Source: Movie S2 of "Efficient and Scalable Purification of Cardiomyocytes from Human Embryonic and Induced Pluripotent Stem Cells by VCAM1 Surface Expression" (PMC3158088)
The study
The authors differentiate human embryonic and induced pluripotent stem cells toward cardiomyocytes in monolayer culture (activin A, then BMP4 and bFGF, then Dkk1), screen antibodies against cell surface molecules, and test whether surface markers can be used to sort cells from these mixed cultures without genetic modification.

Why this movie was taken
It is part of the characterisation of cells sorted with an antibody to the surface protein VCAM1 at day 11 of differentiation and then re-cultured. It shows one live cell 5 days after sorting. The line is probably the human iPSC line 201B6, the paper's default; the exact medium and sorting run for this movie are not stated. Single panel, transmitted light (looks like phase contrast), with no fluorescent marker described. One elongated cell lies diagonally across the field. 405 frames, 274 by 206 pixels; no clock or scale bar is visible, and frame interval and scale are not stated.

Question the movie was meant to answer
What does a single sorted cell do in re-culture: does it stay still or change, and if so, in which parts and with what pattern over time?

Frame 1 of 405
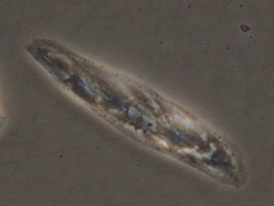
This cell has survived sorting on VCAM1 and five days of re-culture: it has attached and taken up a long, tapered, polarised form, with thin lamella-like margins at both tips anchoring it to the dish. It touches no neighbour in view, so any activity would have to arise within it, apart from mechanical or soluble influences. VCAM1 is an adhesion protein that binds α4 integrin and is known from heart development, but it also appears on endothelium and some stromal cells, so the marker alone does not settle identity.

If this is a cardiomyocyte, it should be able to beat. In immature human cardiomyocytes, spontaneous membrane depolarisation opens L-type calcium channels, calcium released from internal stores adds to the influx, and troponin then lets myosin pull on actin within sarcomeres. Calcium removal by SERCA and the sodium–calcium exchanger permits relaxation. A stromal cell would more likely crawl or ruffle slowly.

Dense material runs lengthwise through the cell body, possibly including myofibril bundles, though no striations are resolved. A paler central area with round dark bodies is probably the nucleus with nucleoli, or a cluster of vesicles. One frame cannot show whether the cell is at rest or mid-contraction; repeated, reversible shortening would distinguish beating from migration.

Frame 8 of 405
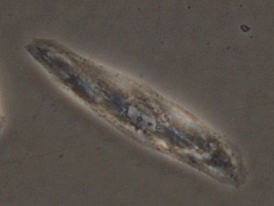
The cell's interior is changing while its two ends stay attached, which looks most like a relaxation caught near its start: the movie probably opened with the cell still strongly contracted. Bright, crumpled folds beside the dense lengthwise material barely change over the first three frames, then fade and smooth out quickly, most clearly toward the lower end, and the pale central area becomes better defined. Phase contrast reports thickness and density, so this fits bunched cytoplasm flattening as tension falls. Specks on the dish stay sharp, making a focus drift unlikely.

If so, cytosolic calcium is probably being cleared, releasing cross-bridges and letting the elastic cytoskeleton spread the contents again. With the tips held by adhesions, force would deform the interior more than shorten the cell. The tips do not advance, arguing against crawling. One smooth, one-way change could still be the start of a contraction or slow cytoplasmic rearrangement; a repeat would decide. The two dark bodies keep their positions, favouring nucleoli over moving vesicles.

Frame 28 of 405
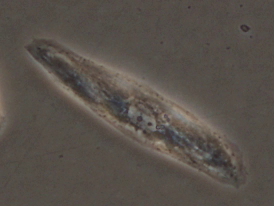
The cell keeps loosening and then settles into a quiet state, as expected if it is finishing a relaxation and entering a diastole-like pause. The remaining bright folds beside the dense bundle in the lower half soften, mostly over the first half of the interval, after which the interior barely changes. That slowing favours relaxation over the start of a contraction, because residual tension should fade as the last calcium is pumped back into stores or exported and the stretched cytoskeleton reaches its resting shape. Slow cytoplasmic settling is not yet excluded.

Both tips stay anchored, and the pale region with its two dark bodies keeps its place, so the cell is neither crawling nor streaming its contents. If this is an immature cardiomyocyte, the pause need not be electrically silent: in similar cells, weak inward-rectifier potassium current lets pacemaker current and sodium–calcium exchange drift the membrane toward threshold. Phase contrast cannot show that; a sudden return of the folds would support it.

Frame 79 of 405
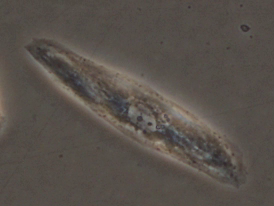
The cell stays at rest throughout this interval. The lengthwise dense bundles, the pale central region with its dark bodies and both attached tips keep their shape and place, and the bright folds do not return in any frame, not even as a brief twitch. The last trace of the earlier folding, about a twentieth of its full extent, only fades away slowly.

This quiet stretch weakens the reading of the opening change as the start of a contraction, and continuous cytoplasmic streaming or crawling also looks unlikely. A single settling event is still possible, because no second shortening has been seen. If the cell is a cardiomyocyte, its cytosolic calcium is probably low now, with troponin–tropomyosin blocking most cross-bridges and passive elements such as titin and the adhesions holding its resting length. A long pause would fit a slow intrinsic pacemaker, with no neighbour in visible contact to trigger it, but the rhythm remains unproven.

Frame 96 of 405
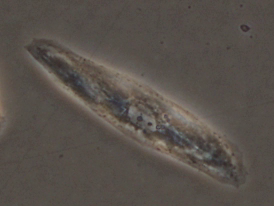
The cell appears to be leaving its long rest, probably at the first moment of a new contraction. It stays still through frame 95; then, within a single frame, the bright streaks along the dense bundle in the lower half rearrange, and brighter, lumpy material appears between the bundle and the nearby cell edge. The upper half begins to shift in the same frame, but far less. The pale central region, its dark bodies and both tips hold their places, so the force, if that is what this is, is only beginning to deform cytoplasm between fixed anchors.

The abrupt onset after a long quiet stretch contrasts with the slower loosening at the start. That asymmetry is expected of a cardiomyocyte: an action potential would raise calcium quickly and recruit cross-bridges, while calcium removal and relaxation take longer. With no touching neighbour in view, the trigger is probably intrinsic. The change is still small, so a stray cytoplasmic shift remains possible until the folds grow and then reverse.

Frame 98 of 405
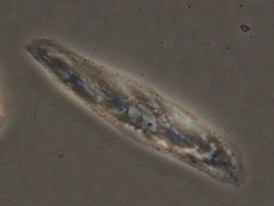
The cell is now clearly contracting: the crumpling that began by frame 96 grows over the next two frames. Bright folds sharpen and spread beside the dense bundle in the lower half, and the cytoplasm on its other side also becomes streaked, as expected if shortening myofibrils squeeze softer material around them. The folds return to much the same region where they faded at the start, making a stray cytoplasmic shift less likely and supporting the earlier reading of the opening as a relaxation.

Both tips hold, and the pale region with its dark bodies moves barely if at all, so the contraction remains nearly isometric. The upper half changes much less. Calcium probably rises throughout so small a cell, so this unevenness may reflect weaker or less aligned sarcomeres, or firmer anchorage, rather than local activation; phase contrast cannot separate these. The rapid onset favours excitation–contraction coupling over slow stromal tension, but reversal is still needed to complete a beat.

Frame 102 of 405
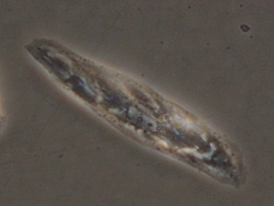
The contraction deepens and now clearly involves the whole cell. The folds in the lower half become brighter and more sharply bounded, while the dense material in the upper half breaks into darker blocks separated by bright creases. A bright patch beside the upper end of the pale region also enlarges. The upper half began in the same frame as the lower but deforms more slowly, which supports activation throughout the cell and weakens the idea of a purely local event; its myofibrils are probably weaker, less aligned or working against a stiffer load.

The change slows smoothly from frame to frame, as expected while cross-bridges continue cycling after calcium has risen and tension builds toward a peak. Both tips and the dark bodies stay almost in place, so opposing pulls appear roughly balanced around the probable nucleus, and shortening is taken up as internal buckling. No relaxation is visible yet, so the beat remains incomplete.

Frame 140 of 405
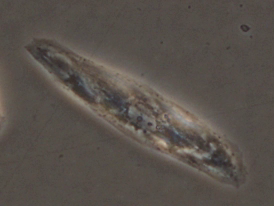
The cell holds its contraction and then begins to relax, so the reversal needed to call this a beat is now starting. The folds keep nearly the same form from frame 102 to about frame 127, so the cell was already close to peak shortening at frame 102. They soften slightly by frame 134 and clearly by frame 140: the sharp creases beside the probable nucleus blur, and the bright fold near the lower tip loses its crisp edges. Much of the crumpling remains.

Such a hold fits a cardiomyocyte, in which a long action-potential plateau keeps L-type channels admitting calcium and cross-bridges cycling. Repolarisation, then uptake by SERCA and export by sodium–calcium exchange, probably now lower calcium; immature stores could make this slow. The movie shows neither voltage nor calcium. Rapid rise, hold and gradual release, between tips that stay anchored, argue against crawling or steady stromal tension. Full return to the resting shape is still to come.

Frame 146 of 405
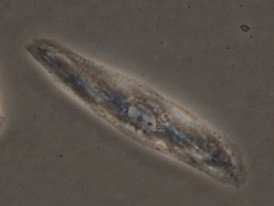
The cell is now well into relaxation, and release has gathered pace: more of the crumpling goes in these six frames than in the first several frames of decline. The blocks in the upper half merge back into a nearly continuous lengthwise bundle, while the sharp zigzag fold in the lower half softens into a blurred streak, and the bright patch beside the probable nucleus dims. This pattern fits calcium falling far enough for troponin–tropomyosin to block many cross-bridges, after which stretched adhesions and elastic elements such as titin probably pull the sarcomeres back toward resting length.

The lower half still shows the most residual folding, mainly because it folded most deeply. Relative to its own peak, it releases at about the same time as the far end of the upper half, and only the stretch just above the probable nucleus lets go a frame or two sooner. That timing fits calcium falling nearly together along the cell. The smoothing resembles the opening frames, strengthening the view that they showed the end of an earlier beat. Both tips and the dark bodies stay in place. Full return to rest is still pending.

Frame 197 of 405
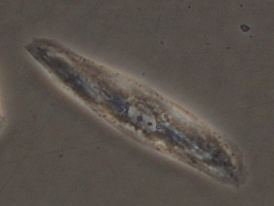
The cell completes its relaxation and returns to rest, which closes one full contraction cycle: onset at frame 96, hold to about 127, release nine-tenths complete by about 152. The last blurred folds in the lower half settle into fine streaks running along the dense bundle, with a slow tail that keeps fading for some 40 frames. The probable nucleus, its dark bodies and both tips are in their resting places.

This reversal makes one-off cytoplasmic settling or crawling a poor explanation and strongly favours a beating cardiomyocyte, though sarcomeres and calcium remain unseen. The return without a visible lasting change in shape suggests elastic recoil, probably from titin, the cytoskeleton and stretched adhesions, once calcium has fallen.

The rest that follows is short, about 45 frames against some 77 for the first one, because frame 197 already shows a first faint return of folding beside the dense lower bundle. If it grows, the cell is firing again after a shorter pause, which would point to a pacemaker that is not strictly regular.

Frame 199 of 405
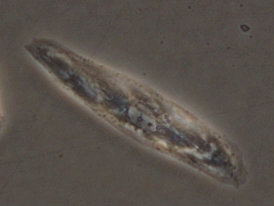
The cell fires a second contraction, which makes the behaviour repeated beating rather than a single cycle. The faint folding of frame 197 grows through 198, and by frame 199 the same zigzag fold along the dense bundle is sharp and bright. The upper bundle begins to break into blocks as well, more slowly. Both tips and the dark bodies hold still, as in the previous beat.

Folds returning in the same places suggest that the same myofibrils, probably fixed to the same adhesions, pull each time. The lower half again deforms faster, so its earlier lead was not chance; stronger or better aligned sarcomeres there remain a likely reason. Both halves start within about one frame of each other, which gives no sign of a slow calcium wave, although a release that starts in the lower half and crosses the cell within a frame is not excluded.

Onset-to-onset is about 101 frames, and this rest lasted some 45 against 77 before. The intrinsic pacemaker is therefore probably irregular, as immature cardiomyocytes often are, perhaps through variable depolarisation or calcium release between beats.

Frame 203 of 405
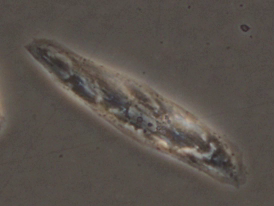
The second contraction spreads through the whole cell and approaches its peak, following nearly the same course as the first. In the lower half, which again folded faster, the zigzag fold thickens into a broad, continuous crease. The upper bundle breaks further into dark blocks separated by bright gaps, and the material flanking the probable nucleus gathers into sharper streaks. The folding is nine-tenths complete by about frame 202, some five frames after it began, the same rise time as in the first beat, so tension is probably nearing its plateau.

Such similar folding in both beats suggests a full, cell-wide activation each time, as an action potential would give, with calcium entry and store release recruiting the same myofibrils. Irregular timing therefore need not mean irregular strength. The tips and dark bodies stay in place, so shortening is again absorbed as internal buckling. Phase contrast cannot measure force or calcium, and this beat has not yet shown its hold or relaxation.

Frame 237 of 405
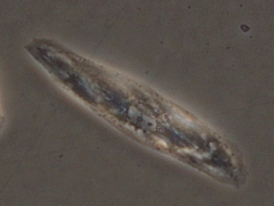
The cell holds its second contraction and then starts to release it, as in the first beat. The folds stay nearly unchanged from frame 203 to about 226, soften slightly by 231 and clearly by 237. By then the dark blocks of the upper half are blurring back into a lengthwise bundle, while the crease near the lower tip has dulled and broken up but is still there. The lower half folds most deeply in both beats, so its crease stays visible longest, yet as a share of its own peak it lets go at nearly the same time as the outer upper half. That fits a greater share of myofibrils, or a more favourable arrangement of them, rather than a longer activation there.

The long hold again fits a sustained action-potential plateau, ended by repolarisation and calcium removal. By frame 237, 40 frames after onset, the folds are as far gone as they were 44 frames after onset in the first beat. A shorter preceding rest often shortens the cardiac action potential, and that could explain the difference, though two beats cannot show it. Both tips and the dark bodies stay in place; recoil is not yet complete.

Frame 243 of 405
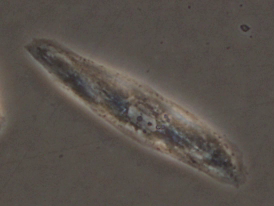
The cell goes through the fast part of its second relaxation, and most of the remaining crumpling in the lower half disappears. The zigzag crease near the lower tip loses its sharp outline by about frame 240 and then breaks into faint streaks along the dense bundle. The bright patches flanking the probable nucleus dim more gradually, and its pale outline becomes clearer. Calcium has probably fallen far enough for cross-bridges to detach faster than they form, so titin, the cytoskeleton and stretched adhesions can draw the myofibrils back out.

The release again gathers speed after a slow start, as in the first beat, but reaches the same state about 46 frames after onset instead of about 50. That modestly strengthens the idea that this contraction is shorter after its shorter rest, which in other cardiac cells reflects a briefer action potential; two beats cannot establish it. Both tips and the dark bodies stay in place, and slight folding remains, so rest is not quite reached.

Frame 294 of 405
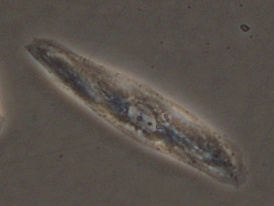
The cell finishes its second relaxation and then rests, completing a second full beat. The faint residual folds in the lower half are nine-tenths gone by about frame 250, some 52 frames after onset against 56 in the first beat, and then fade slowly into fine lengthwise streaks. That agrees with a slightly shorter second contraction. Through to frame 294 the dense bundles, the probable nucleus with its dark bodies and both tips keep their resting places, so the cell again recoils to the same shape without creeping along the dish.

Calcium is probably low and the membrane drifting back toward threshold, neither of which phase contrast shows. This rest has already lasted about 45 frames, as long as the previous one. My view of an irregular pacemaker rests on two rests only; if the 101-frame onset-to-onset interval repeats, the next contraction should come near frame 298.

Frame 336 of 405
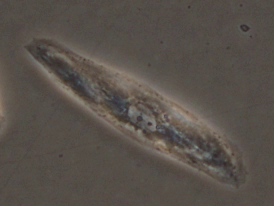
The cell rests almost to the end of this interval, so its second pause becomes its longest: about 86 frames, against some 77 and 45 before. The dense bundles, the probable nucleus and both attached tips keep their resting form through frame 335, without even a brief twitch. In frame 336 the bright streaks beside the lower dense bundle shift and faint folding returns, probably the first moment of another contraction.

The contraction I expected near frame 298 did not come on time; 139 frames separate this onset from the last, against 101 between the first two. This strengthens the case for an irregular pacemaker. With no neighbour in visible contact, the cell probably lacks gap-junction coupling; models of coupled cardiomyocytes show rhythm fluctuation falling as cell number grows (PMC5684290), although measured clusters are not always steadier than single cells (PMC8178324). Small random differences in channel opening or calcium release could therefore shift when threshold is reached. Progressive slowing, for instance from cooling on the stage, is also possible; phase contrast cannot show failed, subthreshold depolarisations.

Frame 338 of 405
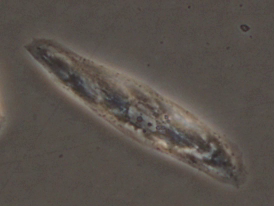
The cell's third contraction takes hold, so its pacemaker was delayed rather than shut off. The faint folding of frame 336 becomes a zigzag fold beside the dense lower bundle at 337 and is sharp by 338, when the upper bundle also splits into blocks around a new bright gap. Both tips and the dark bodies hold. The lower half has now deformed faster three times, although both halves start in the same frame each time or within one of it. That fits a fixed arrangement of myofibrils and adhesions better than a slow spread of calcium, though a very fast one would look the same.

Onset-to-onset is about 139 frames against 101 before, and the rests run roughly 77, 45 and 86. That order is not a steady slowdown, so cooling alone explains it poorly; fluctuating diastolic depolarisation or calcium release in an uncoupled cell is more likely. If longer rest does prolong contraction, half of the folding should persist beyond about frame 381, 45 frames after onset.

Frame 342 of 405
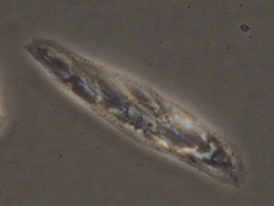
The third contraction spreads through the whole cell and nears its peak. The zigzag fold in the lower half was already sharp at frame 338 and only thickens, while the upper bundle, again lagging, separates into well-defined dark blocks with bright creases between them. Ridges beside the probable nucleus sharpen mainly by about frame 340. The last two frames add little, so most shortening is over about five frames after onset, as in the second beat.

The longest rest has therefore not visibly changed how quickly the cell contracts or where it folds. This fits a threshold event: once an action potential fires, calcium entry and store release probably recruit much the same myofibrils, whatever the preceding delay. Longer rest can alter calcium store load and force in other cardiac preparations, but fold shape is too crude to exclude that here. Both tips and the dark bodies barely move, so the load remains nearly isometric; hold and release are still to come.

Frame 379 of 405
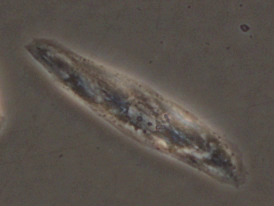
The cell holds its third contraction and then begins to relax, repeating the sequence of the first two beats. The folds barely change to about frame 367, the ridges beside the probable nucleus soften slightly by 373, and release is clear by 379. By then the upper dark blocks are merging back into a lengthwise bundle, while the zigzag crease in the lower half has blurred and broken up but persists. Both tips and the dark bodies stay in place.

Half of the folding is gone by frame 379, about 43 frames after onset and short of my frame 381 limit, against 45 and 41 in the earlier beats. The longest rest therefore did not give the longest contraction, although the shortest rest did give the shortest, so any effect of rest length on duration is small. Beat duration varies by only about a tenth while the pauses vary almost twofold, so the irregularity probably lies in diastolic triggering, whereas repolarisation and calcium removal run a more stereotyped course. Full recoil is still to come.

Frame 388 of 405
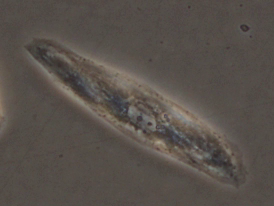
The cell goes through the fast part of its third relaxation and is now close to its resting shape. The zigzag crease in the lower half breaks into fine lengthwise streaks mostly by about frame 383, and the last bright gaps in the upper bundle close over the same few frames. After that, change is slow: the bright patches flanking the probable nucleus dim gradually, and some remain at frame 388.

A fast release followed by a slow tail fits most cross-bridges detaching once calcium falls below the level troponin needs, after which elastic recoil weakens as the myofibrils near resting length. The last folds could instead reflect slow calcium removal.

The cell loses four-fifths of its folding about 48 frames after onset, against about 50 and 45 before, again despite the longest rest, which supports a stereotyped beat with variable triggering. Both tips and the dark bodies hold. Even after its shortest rest so far, the next beat would probably come after the movie ends.

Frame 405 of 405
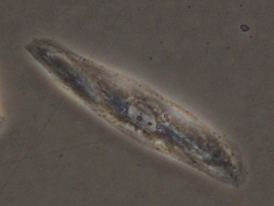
The cell has almost finished its third relaxation when the movie ends. The folding is nine-tenths gone by about frame 390, some 54 frames after onset and close to the earlier beats, and the streaks beside the dense lower bundle then fade very slowly; about a twentieth of the folding remains at the last frame, as at the same stage of the earlier tails. Calcium is probably low again, and the slow tail may be passive viscoelastic recoil. The bright patch beneath the probable nucleus persists, as it did through the long earlier rests, so what remains of it is probably resting structure, not the unreleased folding I suggested at frame 388.

Across the movie, the cell completes three beats, plus the end of an earlier one. Each time the interior buckles between fixed tips, with the lower half deforming fastest and most, then returns to the same form. Stereotyped beats with uneven pauses strongly favour an immature cardiomyocyte with its own irregular pacemaker. Sarcomeres, voltage and calcium remain unseen, the true beating rate is unknown, and one cell cannot show how pure the VCAM1-sorted population is.

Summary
The cell behaves like a small muscle fixed at both ends. It opens the movie strongly contracted, with sharp folds at frame 1, and relaxes over the next 20 or so frames. It then completes three beats, starting at frames 96, 197 and 336. In each, the whole cell begins to fold within about one frame, the half toward the lower tip deforming faster and more. Folding is nearly complete in about five frames, holds for roughly 27–31 frames, is half released 41–45 frames after onset, and is nine-tenths gone by 52–56 frames, with a slow tail. The pauses between beats vary: about 77, 45 and 86 frames.

In cardiomyocytes, depolarisation admits calcium, stores release more, and troponin permits cross-bridge cycling; calcium removal and elastic recoil then restore length. That mechanism probably operates here, but voltage, calcium and sarcomeres were not visible. Without a frame interval, the true rate is unknown. The hold lasts five to six times as long as the rise; in 13 other single iPSC cardiomyocytes, measured by a different method, it was almost absent (PMC3984432).

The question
The movie answers this clearly for one cell: it does not stay still but contracts and relaxes repeatedly, without crawling. Contracted states appear in frames 1, 98 and 199, and near-resting states in 335 and 405; onset at 336 and recoil by about 390 complete the third beat. The interior changes most. Dense lengthwise bundles buckle and break into blocks, while the cell outline and both tips stay put and the probable nucleus barely moves. Beats are similar, but pauses are uneven. This strongly favours a spontaneously beating cardiomyocyte, since no neighbour touches it; what shows of another cell at the field's edge does not change with the beats. It answers identity only partly, and says nothing about the purity of the VCAM1-sorted population.

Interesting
First, beat duration varies by only about a tenth while pauses vary almost twofold. The variability may lie in diastolic triggering of an uncoupled cell. The shortest rest preceded the shortest beat, but the longest rest did not precede the longest. Confidence is moderate, with only three rests. Longer voltage and calcium imaging, with ivabradine or ryanodine, or comparison with coupled clusters, would test it.

Second, the half toward the lower tip deforms fastest and most in all three beats, although both halves start within about a frame of each other. They also release nearly together; only the stretch just above the probable nucleus lets go one or two frames sooner. The lower half may have more or better aligned sarcomeres or softer support; a slow calcium wave looks unlikely, a fast one is not excluded. The pattern is fairly certain, the cause is not. Fast calcium imaging followed by α-actinin staining of the same cell would separate these.

Third, the cell buckles internally rather than shortening: the tips move by less than about a thousandth of cell length and the probable nucleus by about two thousandths. Firm end adhesions on a stiff dish probably make contraction nearly isometric; confidence is moderate. Traction force microscopy on gels of different stiffness, with vinculin staining, would test this; softer gels should allow more tip movement.

